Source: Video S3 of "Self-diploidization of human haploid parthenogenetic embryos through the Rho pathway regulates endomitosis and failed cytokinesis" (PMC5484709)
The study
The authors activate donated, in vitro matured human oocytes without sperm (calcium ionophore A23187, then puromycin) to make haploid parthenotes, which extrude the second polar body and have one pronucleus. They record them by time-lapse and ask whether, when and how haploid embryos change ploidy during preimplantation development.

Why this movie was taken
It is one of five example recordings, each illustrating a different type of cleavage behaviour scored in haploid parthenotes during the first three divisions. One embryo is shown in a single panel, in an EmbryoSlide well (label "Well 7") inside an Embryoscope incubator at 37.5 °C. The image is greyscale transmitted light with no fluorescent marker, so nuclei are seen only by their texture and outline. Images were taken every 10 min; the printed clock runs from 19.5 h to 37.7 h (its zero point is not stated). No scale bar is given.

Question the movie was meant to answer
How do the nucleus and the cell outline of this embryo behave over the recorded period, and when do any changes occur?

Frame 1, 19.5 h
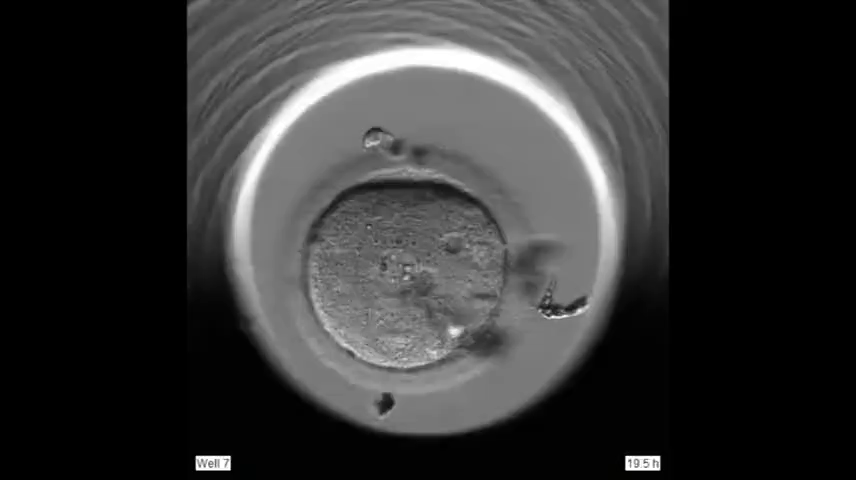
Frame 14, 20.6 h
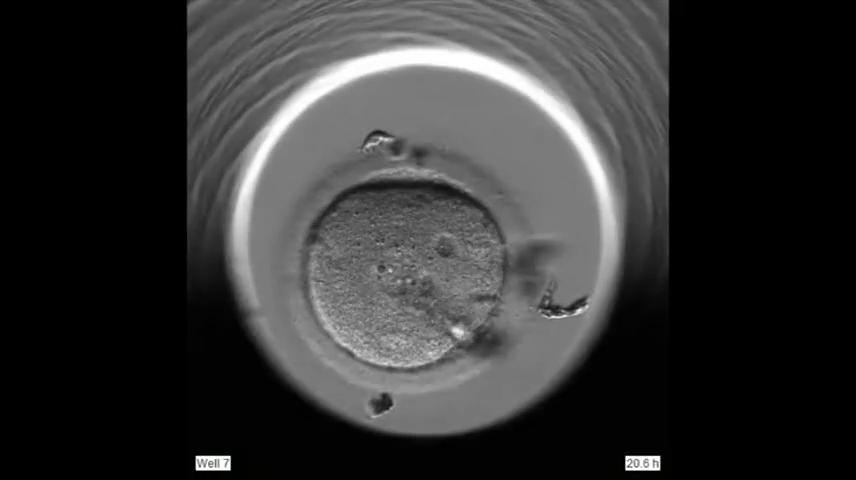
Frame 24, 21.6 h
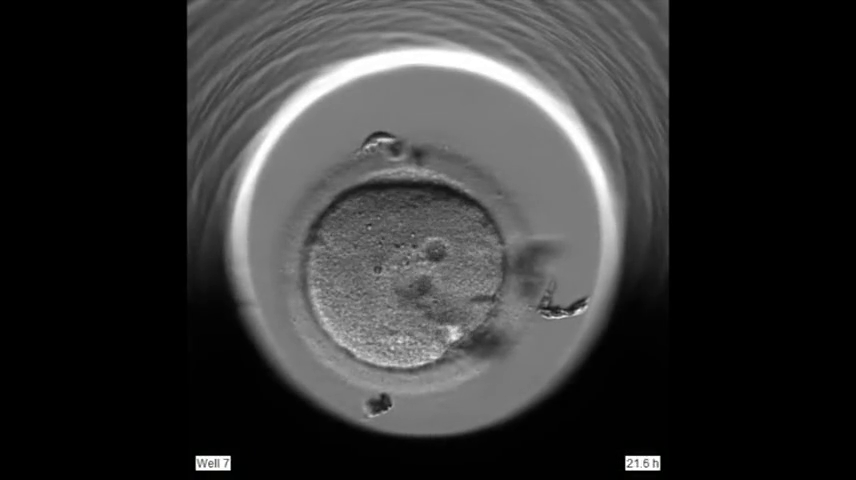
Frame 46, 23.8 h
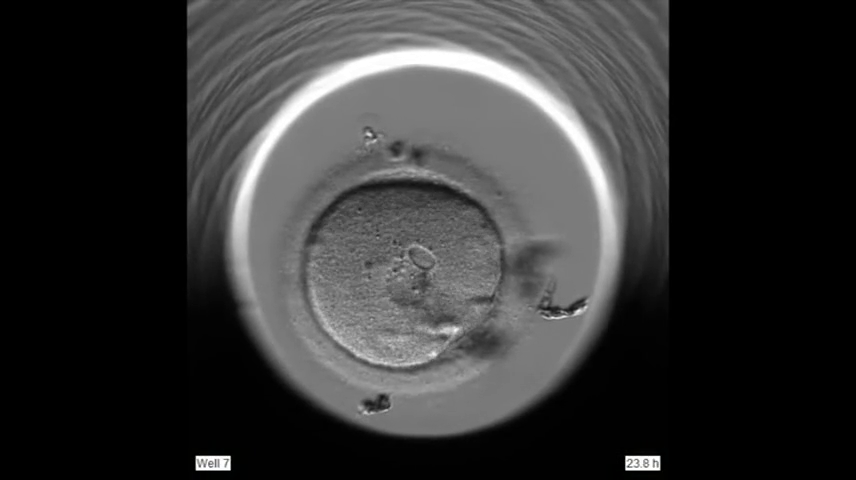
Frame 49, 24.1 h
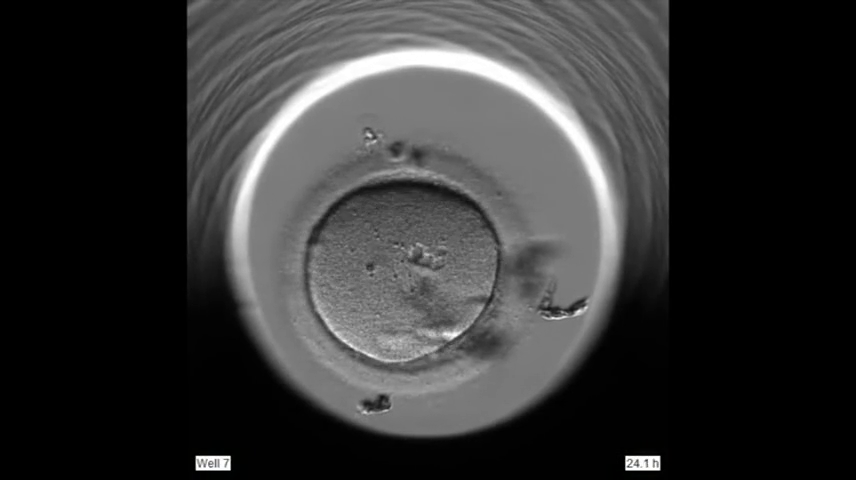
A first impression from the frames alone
The round body is drawn in to the pronucleus over hours, then its remnant lies back near the starting side within about half an hour of nuclear loss. Seen: between 19.5 and 23.8 h the body moves slowly inward until it abuts the pronuclear area. After the ragged stage at 24.0–24.1 h, a sphere stands clearly farther toward the cortex by 24.5 h and stays near there. The outward shift looks several times faster than the inward drift. Inference: an interphase microtubule or dynein pull, or a physical tether to the nuclear envelope, held the body at the nucleus and was released when the envelope opened. The notes treat the fragmentation and the sphere but not this reversal. The sphere may instead be a different object coming into focus.

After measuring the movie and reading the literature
Round body nears nucleus, then seems to split
In one human egg activated without sperm, a bubble-like body drifted inward for about four hours until it touched the nucleus, then stretched and broke up just as the nucleus disappeared, and the bubble seen further out afterwards is more likely one of its pieces than the whole body springing back, though this could not be proved.

What could not be tested comes first: there is one embryo, one focal plane, no label and a 10-min interval, so neither the cause nor the identity of the body can be settled, and no other movie of the paper (0 of 4) has such a body.

The movie follows one haploid human parthenote scored as endomitosis. Besides its pronucleus it holds a sharply rimmed round body. The first reader saw it move in slowly and then lie back outward soon after nuclear loss, and suggested a pull or tether released when the envelope opened.

The inward half is real. With drift under 0.35 px and repeated frames removed, distance to the cell centre falls from 56 to 19 px over 4.25 h, about 8.7 px/h, without an outward interval. By about 22.8-23.5 h the body abuts or overlaps the pronucleus in projection.

The outward half is a real change in the picture but is probably misread. The body elongates from 23.7 h and is crumpled at frame 48 while a pronuclear outline is still visible; the outline is gone in the next exposure. A lobed cluster follows, and the share of texture beyond x=436 goes 0.02, 0.17, 0.21, 0.42 in successive exposures. At frame 53 a smaller sphere lies outside a residual cluster. No ring stood at that site before frame 49. Splitting with an outer daughter piece (about 60%) fits better than recoil of one object (about 12%), so the fourfold speed may compare two different things.

Several measurements weaken this. The body's own apparent volume changed 1.5-fold earlier without splitting, so the sphere's roughly half volume is weak evidence. The inner cluster also shifts outward 5-10 px by eye, and local flow vectors appear around it. The lobe scores at frames 49 and 51 barely exceed background. The sphere's direction lies between the stretch axis and the reversed inbound path, nearer the first. An object coming into focus remains possible (about 18%). A visible outline does not prove a sealed envelope, so release is not refuted by timing.

The remnant is not visibly drawn in again at 27-36 h (by eye).

The paper's passages, Fig. 1C and supplement do not discuss the body. Inward transport of cytoplasm in human zygotes is known; dynein-driven inward organelle movement is known in frog extract. Smooth-ER clusters are linked to cleavage failure, but the body's nature here is unproven and the primary paper could not be opened. I found no description of such a body splitting at nuclear loss, within a limited search.

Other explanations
1) Different object, or another part of the body, coming into focus: about 18%. For: one plane, and the cell rounds up from f49. Against: no ring at the site before f49; a lobe appears as the body disappears. Not excluded.
2) Pull or tether released and the body recoils, whole or in pieces: about 12%. For: quick outward shift close to nuclear loss; inner cluster also shifts ~5-10 px outward. Against: deformation starts at f44-46, before the outline goes; a residue stays inside; direction is nearer the stretch axis; the remnant is not visibly drawn in again while nuclei are present at ~27-36 h (by eye, n=1). Envelope permeability is not visible, so timing does not refute it.
3) Bulk cytoplasmic movement or cell rounding as main cause: about 6%. Radius ~96 -> 91 px, centroid shift ~2 px are too small for 27 px; local flow around the body at f48-f53 cannot be excluded.
4) Micronucleus or second small pronucleus: about 2%. For: breaks up with the pronucleus. Against: no nucleoli seen, sharp refractile rim, persistent sphere.
Remaining ~2%: other. Stage drift or repeated frames do not explain the inward movement.

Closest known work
Nearest opened: PMC8620661 (passages), human cytoplasmic halo as microtubule-organised translocation of cytoplasmic components to the centre. Same: inward organelle movement in the pronuclear stage. Differs: fertilised eggs with a sperm aster, no single large body, no break-up. 
PMC7759381 (passages): dynein-dependent inward organelle movement in frog extract; candidate mechanism only. PMC8695965 (passages): smooth-ER clusters, cites Otsuki 2018 on cleavage failure; same possible inclusion type, no tracking. PMC8713988 (passages): zygote shape and flow changes around nuclear breakdown; no vacuole in the passages returned. PMC3637269 (abstract start only): mouse ER around pronuclei. PMC4501430 (abstract start only): MTOC stretching at NEBD, analogy only. PMC5984874 (Otsuki 2018): not available. 
Left as possibly new: one inclusion's approach, stretching and apparent splitting around pronuclear loss in one haploid parthenote.

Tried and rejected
Stage drift (<=0.35 px). Repeated frames removed. Centroid shift (~2 px) as cause of the outward step. Sphere already present at the outer site: ring score at background to f48, f53 sphere as the visible positive; covers this focal plane only. Flow map gave no sustained outward flow but had local vectors at f48-f53 and no synthetic control, so it does not settle local flow. f46 ellipse volume not used. Cell-outline fit catches debris at lower left and lower right, a few pixels of bias; the lab-frame track agrees in direction. Comparable body elsewhere: none.

